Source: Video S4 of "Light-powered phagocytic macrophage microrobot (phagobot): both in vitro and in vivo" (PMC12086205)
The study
The authors focus a near-infrared laser (1064 nm, beam about 2 µm wide) on single unmodified macrophages, in culture and in living zebrafish larvae, and test whether light can change the cells' state, movement and handling of foreign objects. In their general procedure the beam is held on the cell membrane for 3 min, then moved onto the cell's protrusions to apply optical force.

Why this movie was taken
It belongs to the culture tests with foreign targets. One cultured mouse macrophage (RAW264.7 line) is filmed in a single transmitted-light panel, with no fluorescence, at 37 °C and 5% CO2. The target is a polystyrene (PS) plastic particle, 500 nm across according to the text, marked at the start by a red arrow and the label "PS particle". Scale bar 5 µm. "24X" is printed on the frames, probably the playback speed; there is no clock. Laser power and the beam's on/off times for this clip are not stated.

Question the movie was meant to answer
How do the macrophage and the plastic particle behave relative to each other when the cell is under laser control?

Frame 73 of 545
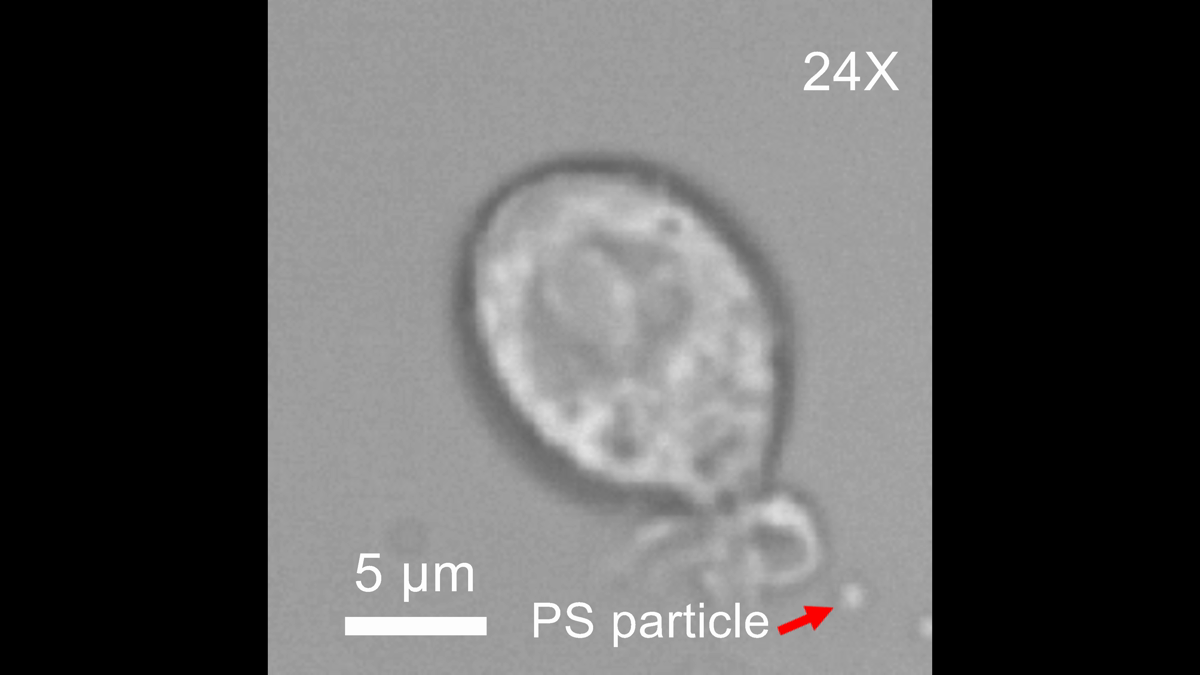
This is a single RAW264.7 macrophage, a cell whose job is to find, engulf and break down foreign material. Macrophages normally explore their surroundings with actin-driven ruffles and protrusions. When surface receptors (for bare polystyrene, probably scavenger receptors) bind a particle, actin pushes membrane around it, and the resulting vesicle matures by fusing with lysosomes. A 500 nm bead sits near the size boundary between phagocytosis and smaller-scale endocytosis, and plastic cannot be digested. The experiment asks whether near-infrared light, by local heating, optical force or both, can steer the cell's protrusion to such a target.

At this point the cell is polarised but has not captured the bead. Its body, roughly 11 by 13 µm, is smooth and rounded at the far side, where a large, even region is probably the nucleus, and tapers toward the particle, where the cytoplasm is granular and holds vacuole-like compartments. From that tapered end the cell extends a looped, ruffle-like protrusion with fainter membrane folds beside it. The marked bead lies free, about 1 to 2 µm beyond the protrusion's edge, and a second similar speck lies farther out. Whether the laser raised this protrusion or the cell made it spontaneously cannot be told from one frame.

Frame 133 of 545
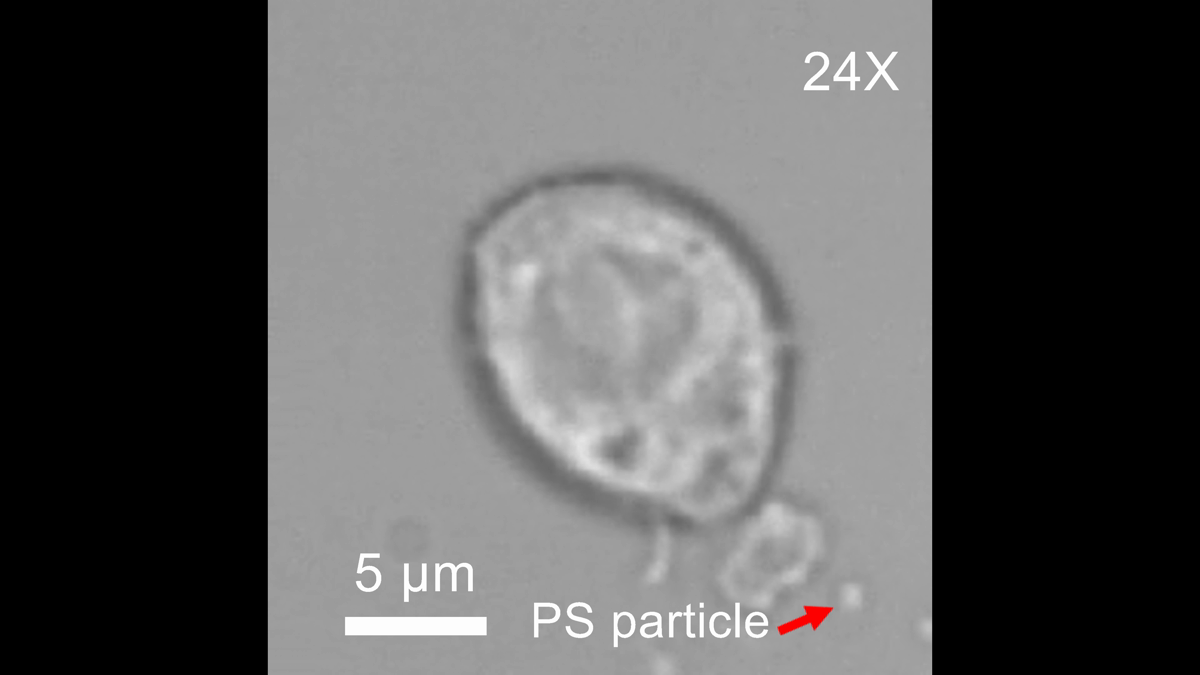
The macrophage is remodelling the side that faces the bead but still has not touched it. After little change early on, its tapered end fills out into a blunt, rounded pole, and granular, vacuole-bearing cytoplasm moves into that pole. The nucleus and the opposite edge move in the same direction by roughly half a micrometre, so the body as a whole has probably shifted slightly as well as changed shape. Contraction of the actomyosin cortex pushing cytoplasm into a softened front could produce this, as could an optical pull.

The looped protrusion becomes a fainter, scalloped ring, which suggests that its actin-supported membrane is being rebuilt or is flattening. Its link to the body is now hard to see, though a thin neck may be out of focus. The neighbouring folds disappear and a short, thin process remains, either a filopodium or a retraction fibre. The protrusion does not follow the body toward the bead: the gap stays at about 1.3 to 1.5 µm. The bead stays put to within about 0.05 µm, so nothing here shows that it is being pulled toward the cell.

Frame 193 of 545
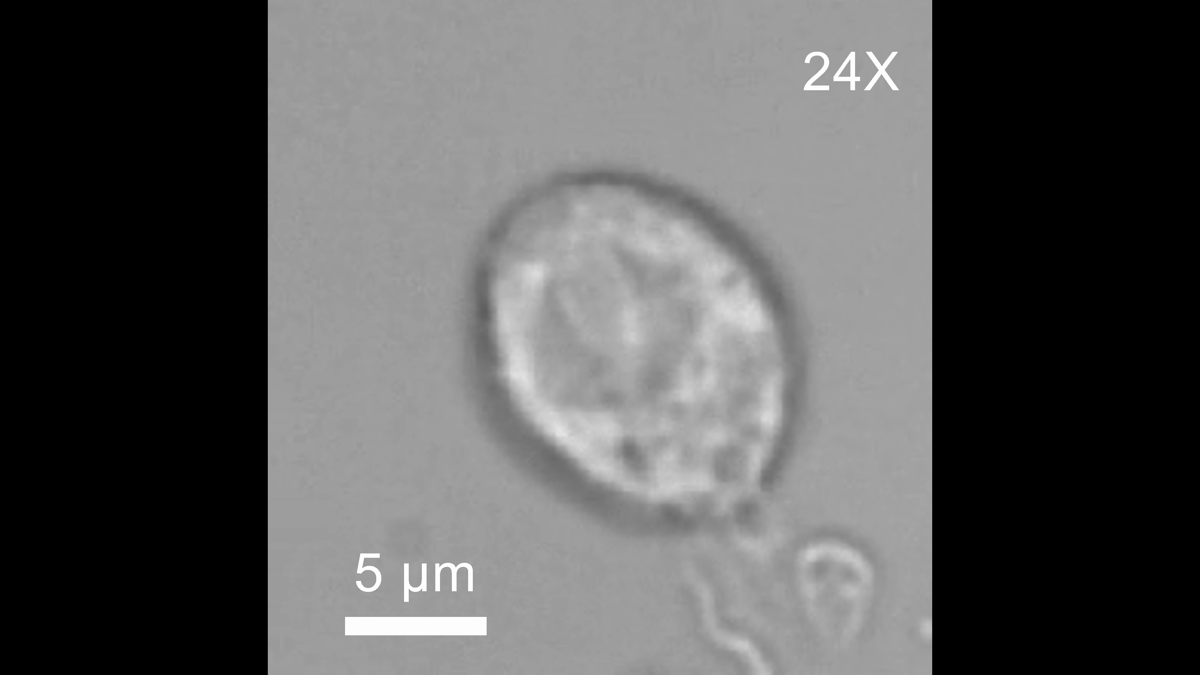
The macrophage has now reached the bead, and it did so by sending membrane out to it. A thin, curved fold grows from the looped protrusion and arches over the bead, then curls into a teardrop-shaped loop around it. The bead moves less than 0.2 µm throughout and still shows, dimmer, as a bright spot inside the loop at the end, so the membrane has come to the bead and not the reverse. This resembles an early phagocytic cup or a curling ruffle, both normally built by Arp2/3-branched actin, though optical force could have guided it. One focal plane cannot show whether the loop has sealed or merely lies over the bead.

Meanwhile the scalloped ring breaks up into folds, perhaps supplying membrane to the new one. These folds now bridge the gap to the body, supporting a thin, out-of-focus connection. Where they join, the sharp cell border breaks up and granular cytoplasm reaches the base, as expected if the cortex there has loosened. The rear edge advances about another half micrometre, and a long, wavy process appears nearby, away from the bead.

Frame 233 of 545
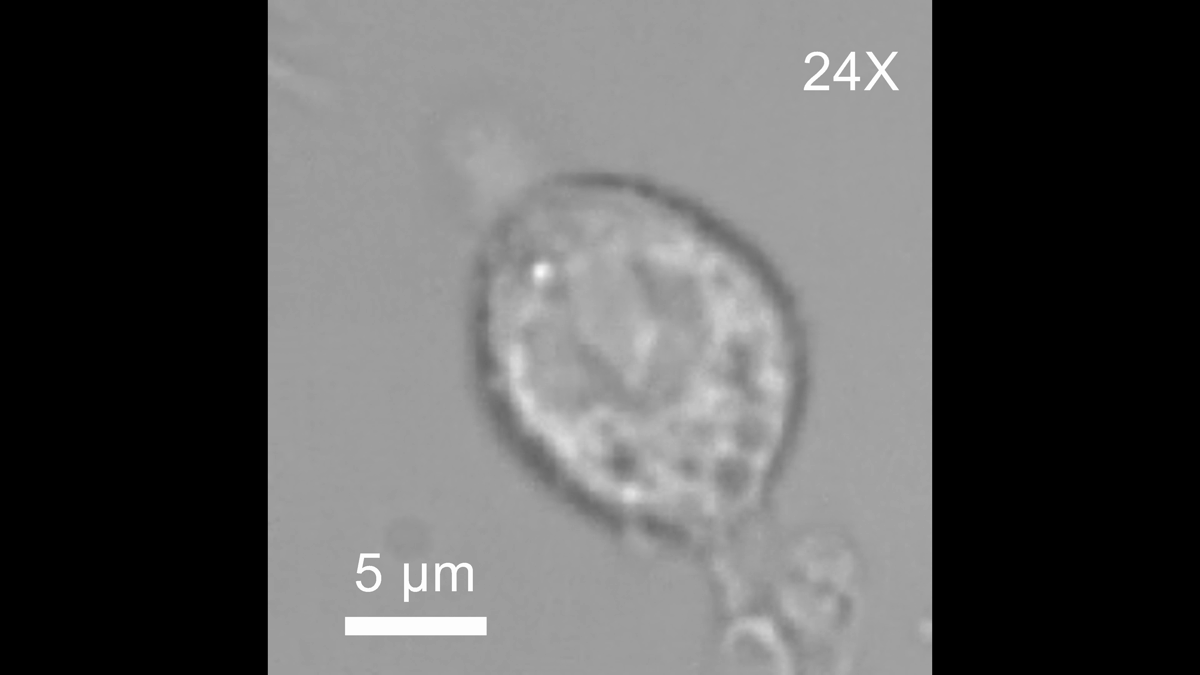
The macrophage keeps remodelling the membrane around the bead, but stable engulfment is not shown. In the first frame step the loop's two arms become thick and bright, with an open gap at the far end, and the bead stops being visible as a separate spot. A small shift of the whole cell in the same step points to a cut or refocus, so neither the opening of the loop nor the loss of the bead can be timed. The bead may have merged with one arm of the fold or lie just above or below it. The horseshoe then holds its place and crumples into folds. The long, wavy process becomes linked to the body by a short neck, and the pole tapers toward it. This fits membrane being gathered in by actin turnover and actomyosin contraction, though optical force could also contribute.

Dark, round, vacuole-like compartments become more distinct in this pole; they could be macropinosomes or endolysosomes. In several abrupt late steps the neighbouring process rounds into a loop, the folds fade, and a blurred, possibly membranous structure shows beyond the rear. A bright granule also appears beside the nucleus, far from the capture site. The steps look like refocusing, so the granule cannot be taken as the internalised bead, whose position is now uncertain.

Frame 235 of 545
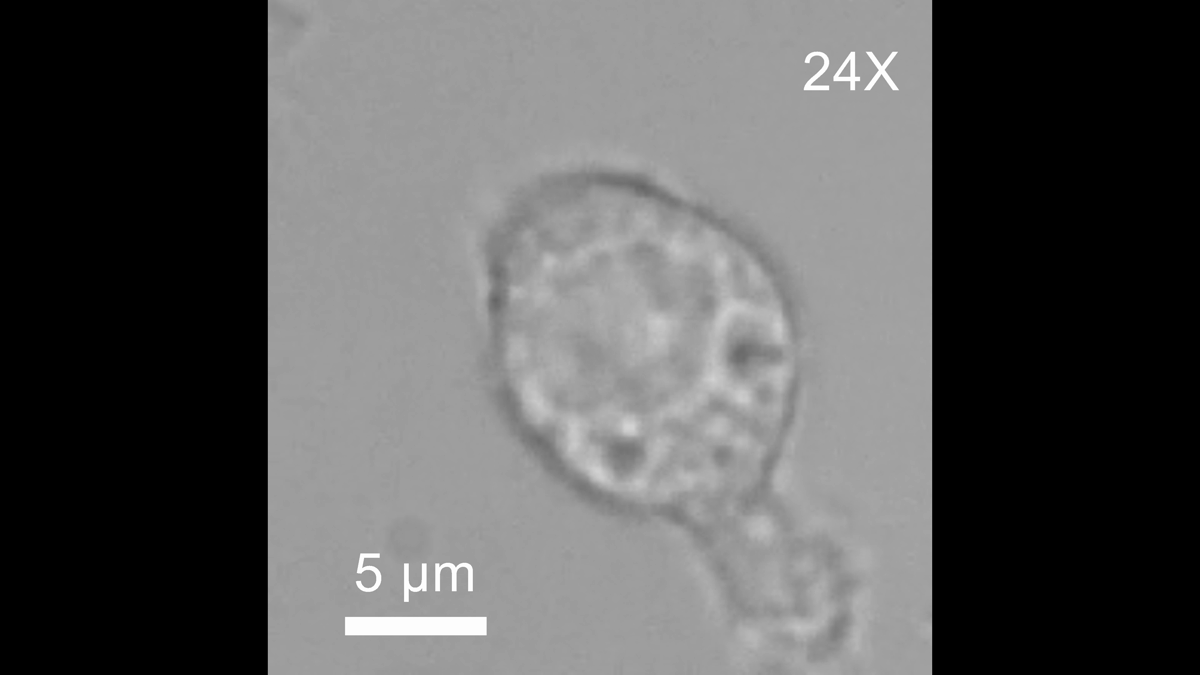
The macrophage now shows a broad, granular lobe joined to its body by a neck about 3 µm wide, where there were separate loops and a thin connection. Almost all of the change falls between two consecutive frames, and the cell outline and internal texture change with it, so a refocus or cut is the likeliest cause. The lobe ends close to where the folds and the horseshoe lay, so the earlier loops may be edges of this one protrusion seen at another depth. Cytoplasm flowing into merged folds is possible, but its speed cannot be judged.

A compartment about 2.4 µm across its bright rim, with a dark interior, is now clear near the cell edge beside the nucleus, where smaller dark spots lay before. It could be a macropinosome or fused endolysosomes, and is much larger than the bead. The granule beside the nucleus has almost gone, as a small refractile body would on leaving focus. A bright spot in the neck is a possible bead or a vesicle. It lies about 4 µm nearer the body than the bead's last position and came into view with the same step, so no inward journey was seen and uptake remains unproven.

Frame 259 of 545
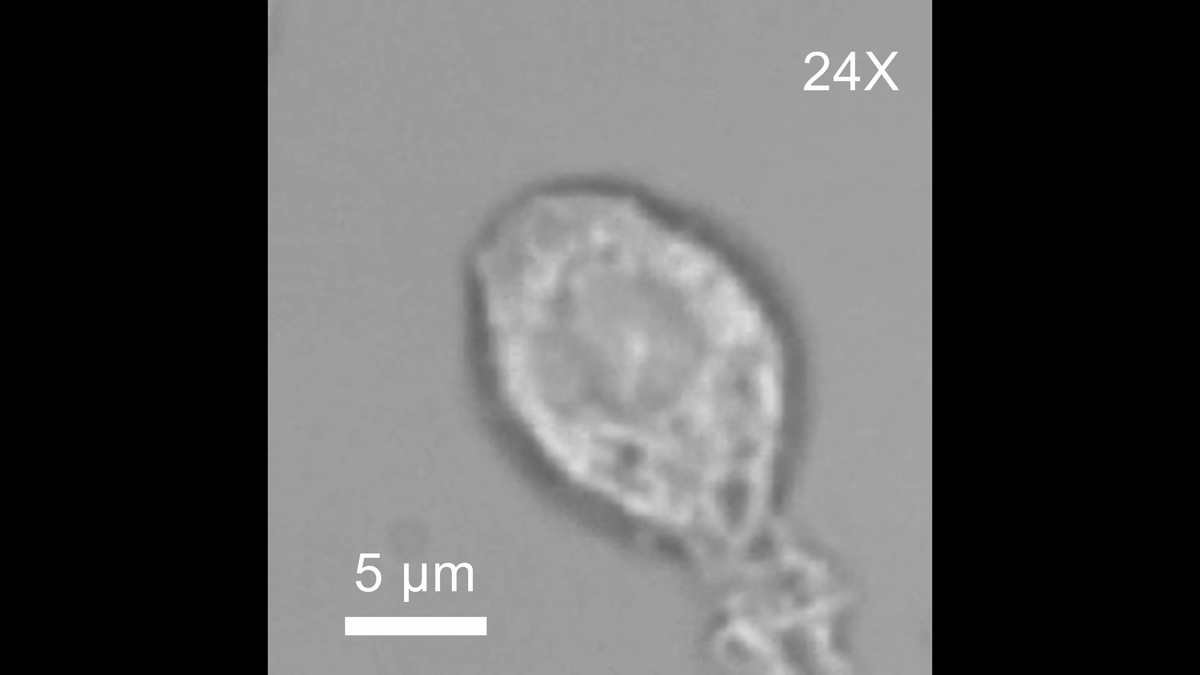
The macrophage holds its overall shape while its vacuoles change only modestly. The large compartment beside the nucleus keeps a bright rim about 2.4 µm across, although its dark interior narrows by roughly a tenth and rounds up, so real loss of volume is small at most. The compartment on the opposite flank becomes more irregular, and small vacuoles become more distinct between the nucleus and the neck, as macropinosomes or endolysosomes shifting and exchanging membrane might look.

A rapid series of steps then alters the whole view. The capture-side lobe is replaced by a mesh of folds, the opposite-flank compartment looks round again, and the one at the neck's base goes from round to elongated as the entire cell border thickens. This looks like the focus passing through the cell, so contraction or ruffling need not be invoked.

A bright granule beside the nucleus returns during the steps and vanishes again, so its visibility depends on focus. The neck spot stays put, then is lost among the folds. The free speck beyond the bead also disappears at the first of these steps, although the nucleus hardly moves, so an object outside the cell left or drifted from view. None of this establishes uptake.

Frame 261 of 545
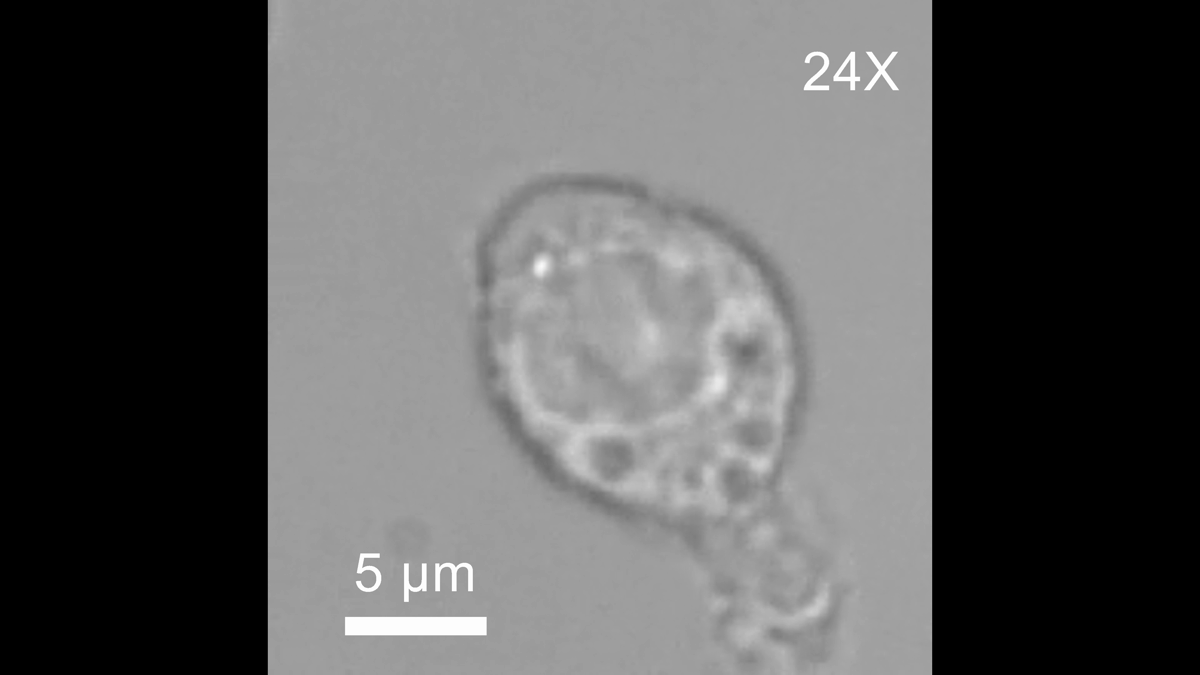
The macrophage itself probably changed little here. It holds still for one frame, then its border, nucleus and vacuoles all look different in the next, a jump best explained by a refocus or cut. The new plane gives a clearer view of its organisation. A sharply bounded nucleus fills the side away from the bead, while round, dark-centred compartments crowd the cytoplasm between the nucleus and the neck, as macropinosomes or endolysosomes would. The one near the cell edge beside the nucleus still has a rim about 2.4 µm across; the others are nearer 1.3 to 1.5 µm.

The opposite-flank compartment and the one at the neck's base are round here, so their outlines depend on the depth at which they are viewed.

The capture-side membrane again appears as a granular lobe edged by a curved fold, so the protrusion persists. The bright granule beyond the nucleus returns, and another bright spot lies at the nuclear edge, beside the edge compartment. Either could be a lipid droplet, a dense vesicle or a bead, but neither has been followed inward from the capture site, so uptake remains unproven.

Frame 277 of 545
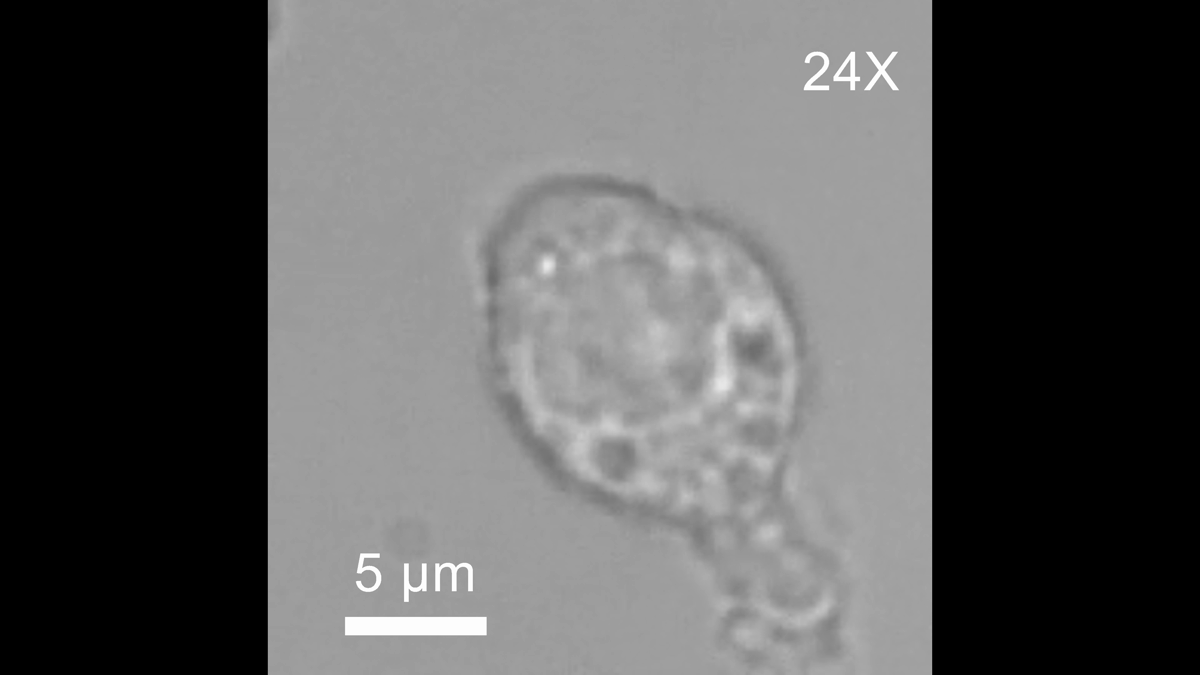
The macrophage holds its organisation over this interval, while the focus apparently sweeps through it and back. The nuclear border, the granule beyond the nucleus and the round compartments near the flank and neck fade, then return in almost the same places, which real disassembly and rebuilding would hardly achieve. The compartment beside the nucleus stays dark throughout and its dark interior looks larger in the other plane, so it probably extends through more of the cell's depth.

The capture-side membrane also persists: it appears as two strands in one plane and as a lobe with a curved fold in the other, as a folded, three-dimensional protrusion would. The bright spot in the neck remains visible and nearly stationary, so nothing shows cargo moving into the body. It could be the bead or a vesicle. The rear edge ends about 0.3 µm nearer the neck, too little to separate contraction from residual defocus.

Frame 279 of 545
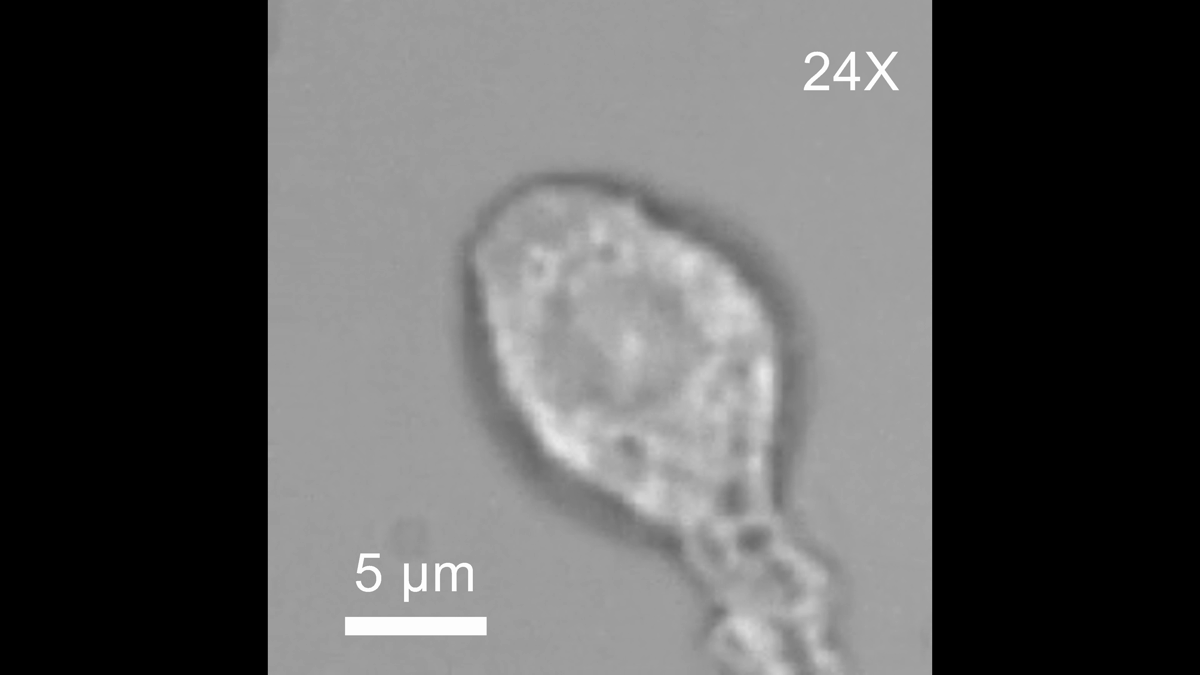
The macrophage probably did not reorganise here: nearly all of the change falls within one frame step, and the cell then holds still, which points to another refocus or cut. The thick border and tapered body resemble those in the frame 259 note, while the notch in the cell edge and the two-stranded, folded protrusion persist, so its polarity toward the capture side is maintained. The compartment beside the nucleus has almost faded in this plane.

This plane resembles one in which the second free speck was bright earlier, and the bead's starting position, now close to a micrometre outside the folds, is empty. The bead has therefore left that spot or is hidden. It may have gone with the membrane, but the neighbouring speck is absent too, so flow or drift is not excluded.

The granule beyond the nucleus turns from a bright point into a small ring with a dark centre, as a refractile body would on defocus. A dark, round body about 1 µm across now sits in the neck, roughly half a micrometre from the earlier bright spot. They could be one bead-containing vesicle or two separate compartments, so uptake remains unproven.

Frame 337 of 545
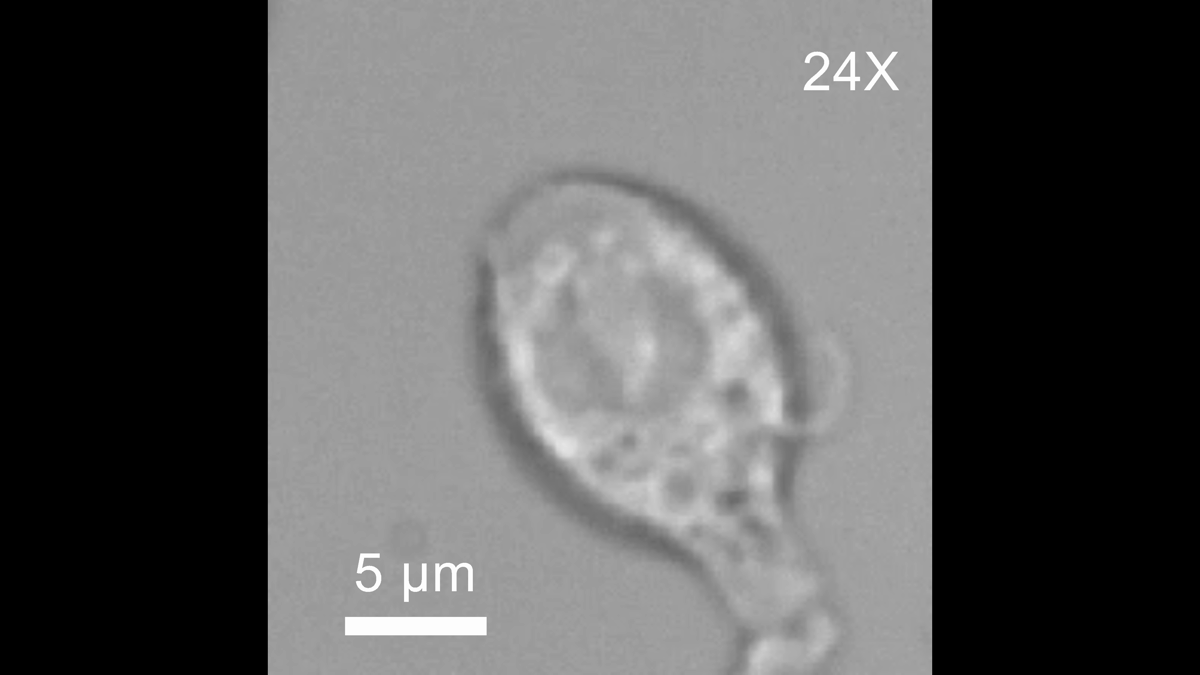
The macrophage is now moving cytoplasm into its capture-side protrusion while making new membrane folds on its flank. After an initial refocus, a smooth tongue of cytoplasm fills the neck, mostly in the second half of the interval, and the mesh of folds is left at its far end. Because this builds gradually while the nuclear border stays clear, it is probably real. Cortical contraction could drive such flow, and optical pulling could assist it.

On the flank a small fold appears and nearly disappears, then a larger thin loop about 3 µm long stands out roughly 2 µm nearer the neck. They are therefore probably two separate protrusions. This resembles actin-driven ruffling or a bleb, and shows that membrane activity is not confined to the bead side.

The compartment at the neck's base becomes smaller and irregular late on, perhaps through tubulation or tilting out of focus. A bright streak stays inside the nuclear outline throughout, so a nucleolus or a fold of the nuclear envelope is likelier than a bead. Uptake remains unproven.

